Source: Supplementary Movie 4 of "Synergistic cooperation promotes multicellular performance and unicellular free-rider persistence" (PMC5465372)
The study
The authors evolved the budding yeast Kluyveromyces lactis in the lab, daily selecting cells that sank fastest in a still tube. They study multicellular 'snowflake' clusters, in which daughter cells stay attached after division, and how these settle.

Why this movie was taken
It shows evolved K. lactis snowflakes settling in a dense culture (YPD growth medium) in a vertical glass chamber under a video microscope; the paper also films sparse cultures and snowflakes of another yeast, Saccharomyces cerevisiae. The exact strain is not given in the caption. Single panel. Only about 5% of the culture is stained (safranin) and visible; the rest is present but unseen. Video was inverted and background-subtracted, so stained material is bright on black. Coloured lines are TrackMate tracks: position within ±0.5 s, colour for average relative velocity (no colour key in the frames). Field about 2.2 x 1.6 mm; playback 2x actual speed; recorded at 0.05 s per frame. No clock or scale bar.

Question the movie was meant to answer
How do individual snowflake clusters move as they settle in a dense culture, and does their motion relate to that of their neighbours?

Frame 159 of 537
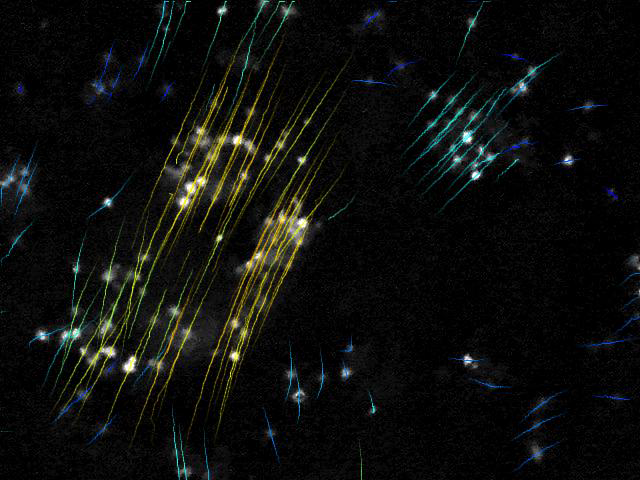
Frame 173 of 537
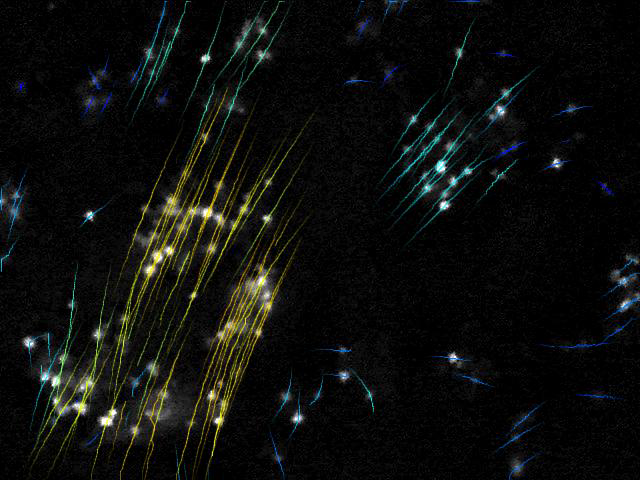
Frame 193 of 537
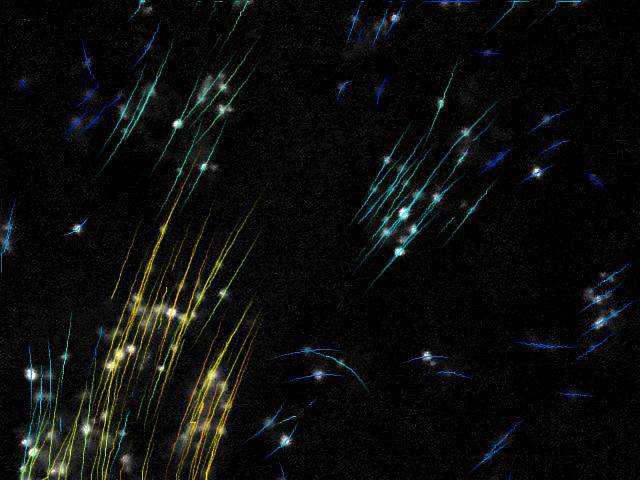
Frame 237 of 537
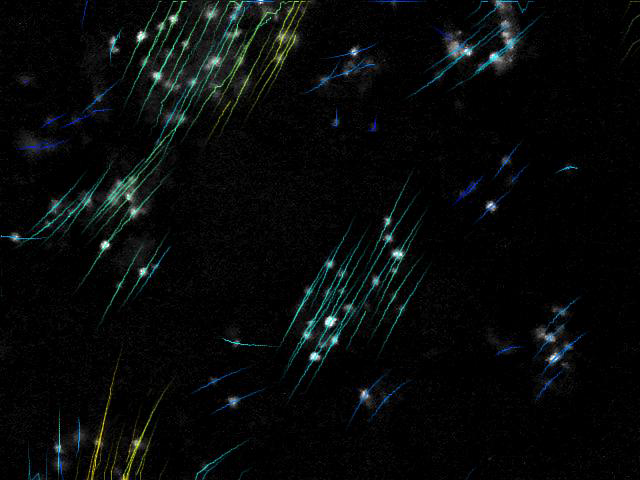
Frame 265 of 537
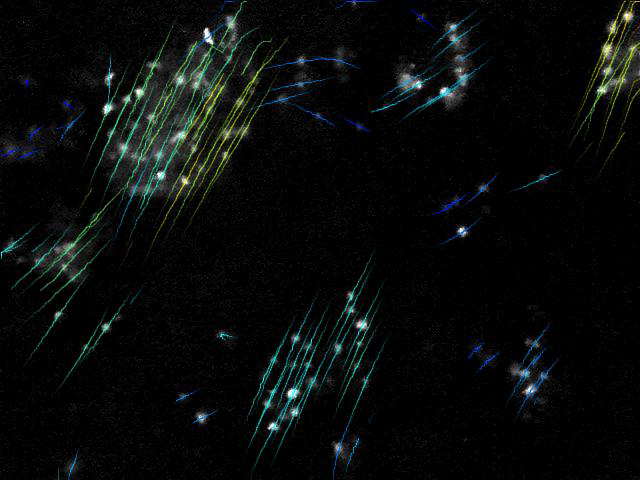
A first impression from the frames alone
A second level of grouping: snowflake clusters appear bonded into larger flocs that translate and turn as units. Seen: groups of separate stained bodies keep their mutual arrangement while falling. The arc holds its shape, the upper-centre group turns with little change in spacing, and the trio rotates about 75 degrees with unchanged spacings. Known: K. lactis snowflakes can flocculate in YPD. Inference: clusters formed by incomplete separation are themselves joined by adhesion, giving clusters of clusters. Smooth shear would normally distort a group as it turns, so rigid rotation is stronger evidence for bonding than parallel tracks. Unstained members could be the bridges.

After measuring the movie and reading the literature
Yeast snowflakes sink joined into larger flocs
One of four named groups of yeast clusters clearly fell and turned as a nearly rigid unit, which fits clusters being stuck together in larger flocs, already a central conclusion of the source paper.

The test that matters most could not be run: the same rigidity measurement in a culture with flocculation blocked. The galactose, glucose and S. cerevisiae movies contain no five-body group to fit, and a pair comparison showed no clean contrast. So the movie alone cannot show that adhesion causes the motion described.

When flocculent snowflakes sink, neighbours could fall in parallel merely by sharing a downdraft. A turning group is more informative: loose bodies in shear should spread and squeeze, a bonded floc should not. I tracked the stained bodies and fitted rotation and stretch.

Of the four named groups, one passes clearly. The hook's five best-tracked bodies turned 15-16 degrees over 55 frames with stretches of 1.05 and 0.97. Dropping any one body changes little, and over frames 290-328 its strain, 0.013, lies below the range for tracks around it, 0.15-0.17 with bootstrap lower limits near 0.09-0.10. Whether those surroundings turn by the same angle is uncertain.

The trio keeps its spacings within about 10% while turning 54-90 degrees, depending on the window. That is not proof. In non-flocculent S. cerevisiae, two visibly separate clusters turned 47 degrees about each other at almost the same net spacing, simply because one was passing the other. The arc turns too little in the stated frames; a longer window favours rigidity. The haze deformed about as much as shear predicts.

Groups chosen by position alone give the wider picture: of 48 that turned more than 10 degrees, 8 were near-rigid and 31 deformed by over 20%. Rigid turning exists but is not the rule, though such groups may mix bonded and free bodies.

The biology is already in the source paper. Its abstract says clusters reversibly assemble into social groups. Galactose cuts settling from 19.1 to 4.1 mm/min. Fig 4c shows differently stained snowflakes attached in settling aggregates, Fig 6 draws clusters joined into flocs, and Figs 5 and 7 say unstained members mean visible clusters need not touch. Methods call multi-snowflake particles flocs, and give 33.3 um as the upper snowflake diameter, far below the hook's 260 um. A later K. lactis paper, opened in part, also describes settling by flocculation.

Seen: one floc-sized group moving almost rigidly in a deforming field. Inferred from the paper: that flocculation bonds hold it. Untested: bonds or unstained bridges in this movie, and stiffness differences between flocs. The remaining novelty is one modest measurement, so interest is low.

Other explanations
1) Unbonded clusters sharing a wake or backflow. For: 31 of 48 turning five-body groups deform by over 20%; trio surroundings turn 60 deg; two non-flocculent S. cerevisiae clusters, visibly separate with a faster one passing, turned 47 deg with spacing 23.6 to 23.5 px, so constant spacing in a pair, and by extension a trio, does not prove a bond. Against: the hook's strain is below the ambient bootstrap range. Likelihood about 0.08 for hook, 0.25 for trio and arc.
2) One large snowflake with bright lobes. For: trio compact. Against: spacings of 42-68 um exceed 33.3 um. About 0.03.
3) Tracking or overlay artefact. For: probable split blobs in S. cerevisiae; generous detection, 177 per frame. Against: separate blobs in raw zooms. About 0.02.
4) Branch entanglement rather than lectins. Not tested by this movie; the paper's galactose result is against it as main cause. About 0.05.

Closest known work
PMC5465372 (source, opened) is nearest: same organism, movie and conclusion, with galactose test and Fig 4c attachment. Left as new: only the strain and rotation measurement for one floc. PMC13630254 (opened, passages): K. lactis snowflakes settle by flocculation and unicells attach; no group mechanics in the passages read. PMC11227552 (opened by word search, no match for flocculation or aggregation): genetics. Abstracts or openings only: PMC10611430 (clonal snowflake against aggregative floc S. cerevisiae, as separate lines), PMC11524534 (entanglement), PMC10815830 and PMC9889388 (mineral or sediment floc restructuring).

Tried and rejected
Rigid turning as a general rule: rejected, 8 of 48. My earlier statement that tracks outside the hook turn by a similar angle: dropped, it changes with the tracks chosen; the strain contrast stays. Haze as a rigid unit: not confirmed. Pooled pair test across movies: no clean contrast; S. cerevisiae had the largest stable share. Spacing constancy in small groups as proof: rejected by the S. cerevisiae pair. Rigid components of 4 or more bodies hold 33% of track-windows, but were selected for rigidity. Of the 1112 triangles, 40-48% of those turning over 10 deg deform by less than half the shear expectation, so most do not. Speed against strain: rank correlation 0.01. Arc surroundings: too few tracks. A check printed nothing.

